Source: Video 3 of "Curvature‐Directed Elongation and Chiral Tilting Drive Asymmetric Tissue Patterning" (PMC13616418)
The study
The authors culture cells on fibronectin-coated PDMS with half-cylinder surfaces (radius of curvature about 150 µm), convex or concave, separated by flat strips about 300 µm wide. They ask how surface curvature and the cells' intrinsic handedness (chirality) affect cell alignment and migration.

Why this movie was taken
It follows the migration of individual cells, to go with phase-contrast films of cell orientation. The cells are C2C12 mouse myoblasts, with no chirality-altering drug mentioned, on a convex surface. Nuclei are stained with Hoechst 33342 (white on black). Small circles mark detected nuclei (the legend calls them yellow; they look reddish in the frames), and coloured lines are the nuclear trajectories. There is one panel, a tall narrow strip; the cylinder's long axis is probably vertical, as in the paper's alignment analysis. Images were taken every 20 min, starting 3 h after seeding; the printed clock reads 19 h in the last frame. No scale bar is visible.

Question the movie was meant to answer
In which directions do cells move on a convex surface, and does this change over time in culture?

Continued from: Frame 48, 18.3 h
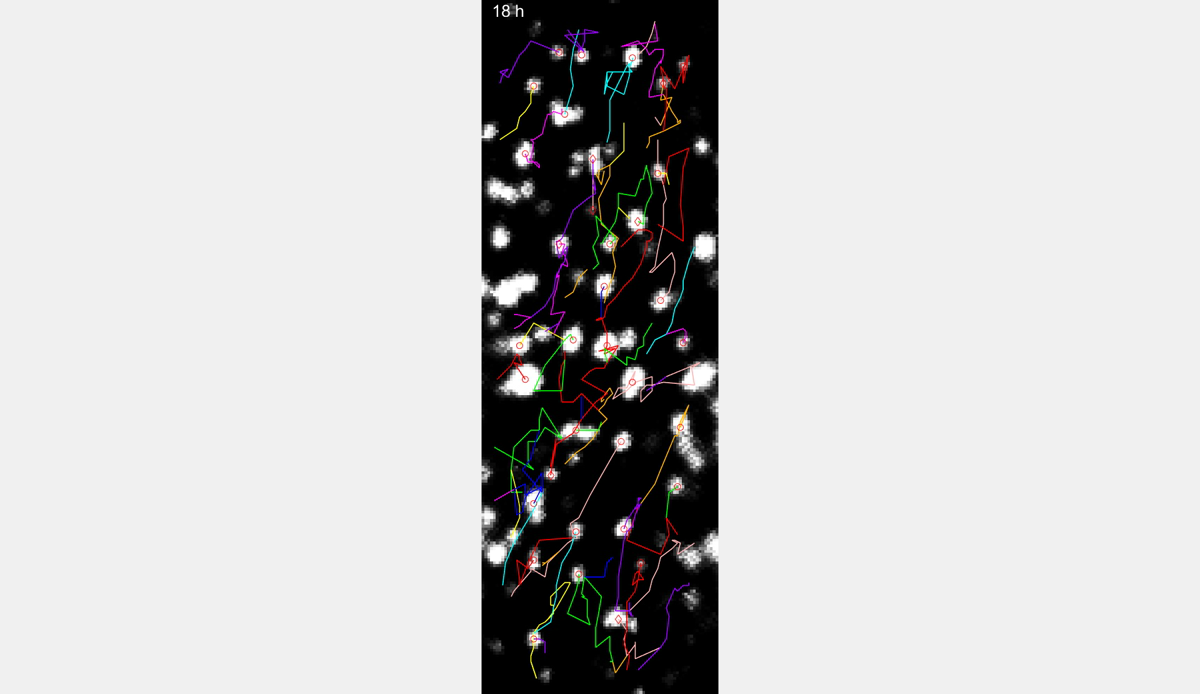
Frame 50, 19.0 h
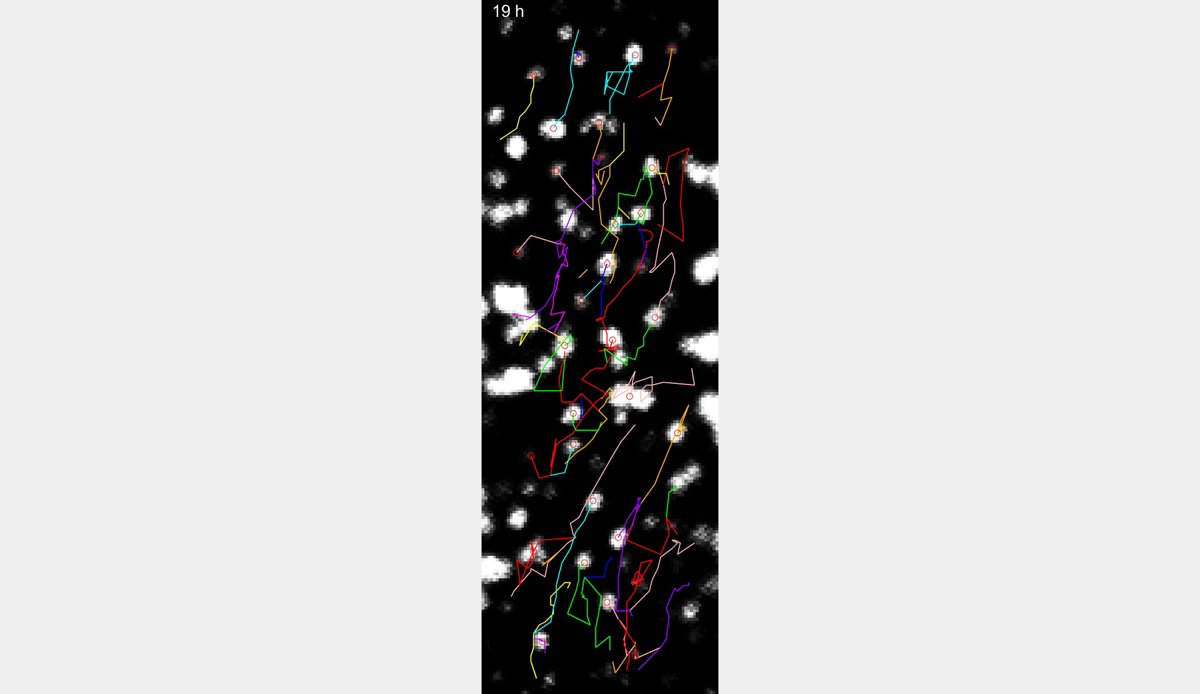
The lone climber has run out of open space. The myoblast kept moving along the lean at first, but by 19 h it has apparently joined the large nucleus ahead in a cross-axis bar, and its track ends there. This supports contact as the local brake on persistence, though the merged bodies obscure its identity.

Older contacts are turning toward the ridge axis. A mid-strip pair passed from side by side through overlap to an axial stack, while the bar below turned and opened to about two diameters. Its lower member could instead be a faint climber from below. Bending cost may favour this reordering, but the flank masses remain broad across the axis.

Opposed travel persists: one upper mid-strip nucleus climbs while a right-hand neighbour descends. Over 16 h, movement has favoured one axis tilted about 15°, by the end in both directions about equally, and successive steps have lately been less persistent, as expected if encounters interrupt them more often. Handedness could explain the lean. Slight cylinder misalignment is not excluded here, but a companion convex film with nearly upright ridge walls shows cells leaning the same way by about 20°, so misalignment is unlikely to be the whole cause.

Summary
C2C12 myoblasts crawl by actomyosin traction on fibronectin. A convex ridge probably favours lengthwise travel because stress fibres then bend least, while contact and intrinsic handedness can redirect cells. Here Hoechst shows only the nuclei, so polarity and cell shape are inferred.

At 3 h the cells were sparse, but oval nuclei already lay mostly along the presumed axis without a clear tilt. By 5-8 h many cells moved persistently along it and a lean to one side appeared. Until about 14 h roughly two thirds to three quarters of moves headed toward the top, with the strongest stream in the upper strip near 10 h and again at 12 h; a small shared drift may contribute. After about 14.5 h the two directions were balanced. From then on encounters became frequent and step-to-step persistence fell: cells passed, stalled, reversed or clustered, then often escaped along the ridge. Isolated nuclei split as in mitosis at about 5 and 8 h, and probably at 9.5, 11.5 and 14 h, but several other splits were overlapping cells parting. Clusters repeatedly reopened, and nothing demonstrated fusion.

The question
Myoblasts moved mainly along the presumed cylinder axis: about three quarters of steps were more lengthwise than crosswise. Alignment of the steps rose from weak in the first hours to a maximum at 10-14 h, then eased slightly. The tilt also changed: close to 0° at 3-5 h, 9-17° at 5-10 h, and about 15-20° clockwise, as displayed, from then on; nuclear long axes turned the same way, reaching about 24°. So the axis preference came first, the lean followed, and the initial bias toward one end was lost. Companion films help with the cause. On an upright convex ridge cells lean the same way by about 20°, whereas on the flat strip they lie closer to crosswise by 19-27 h, and on concave surfaces steps tilt to the other side with weaker order. This favours curvature over camera angle or misalignment, but each is one film. Handedness is plausible, since C2C12 cells on flat rectangles lean clockwise by about 9° (PMC12677580); on flat PDMS stripes the mean bias was only -0.5° to -3.6° (PMC6190404), and airway smooth muscle cells also sit at 15-30° to the axis of convex tubes (PMC8505749). Drug-treated cells are needed.

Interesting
1. Contact outcomes vary: some nuclei pass each other, others part or stall, the same three outcomes seen in one-dimensional collision assays (PMC3773336), and several side-by-side pairs become axial stacks. Contact inhibition may depend on approach angle, with bending cost favouring the axial order. I am moderately sure of the variety and unsure of the cause, since the reverse reordering also occurred. Membrane-labelled cells imaged every 2 min, with contacts scored on convex and flat surfaces, would test it.

2. The clearest probable sisters separated along the axis or lean (5.3, 8, 9.5, 11.5, 14 h), often after a bright bar formed across it, so curvature-guided elongation may orient spindles. Confidence is low to moderate: few cases, and overlap mimics division, as at 9.5 h on the left flank, in the upper right at 14.1 h and in the lower strip at 16.1 h. H2B and tubulin reporters would give division angles.

3. Bright nuclear area on both flanks roughly doubled by 16-19 h, and large masses became common there, though also in mid-strip. Cells may gather where the ridge meets the flat strips, or foreshortening and blur may merge nuclei; the flanks are out of focus in the companion phase film. I am fairly sure of the masses, not of accumulation. Confocal stacks with nuclei counted per true surface area would decide.

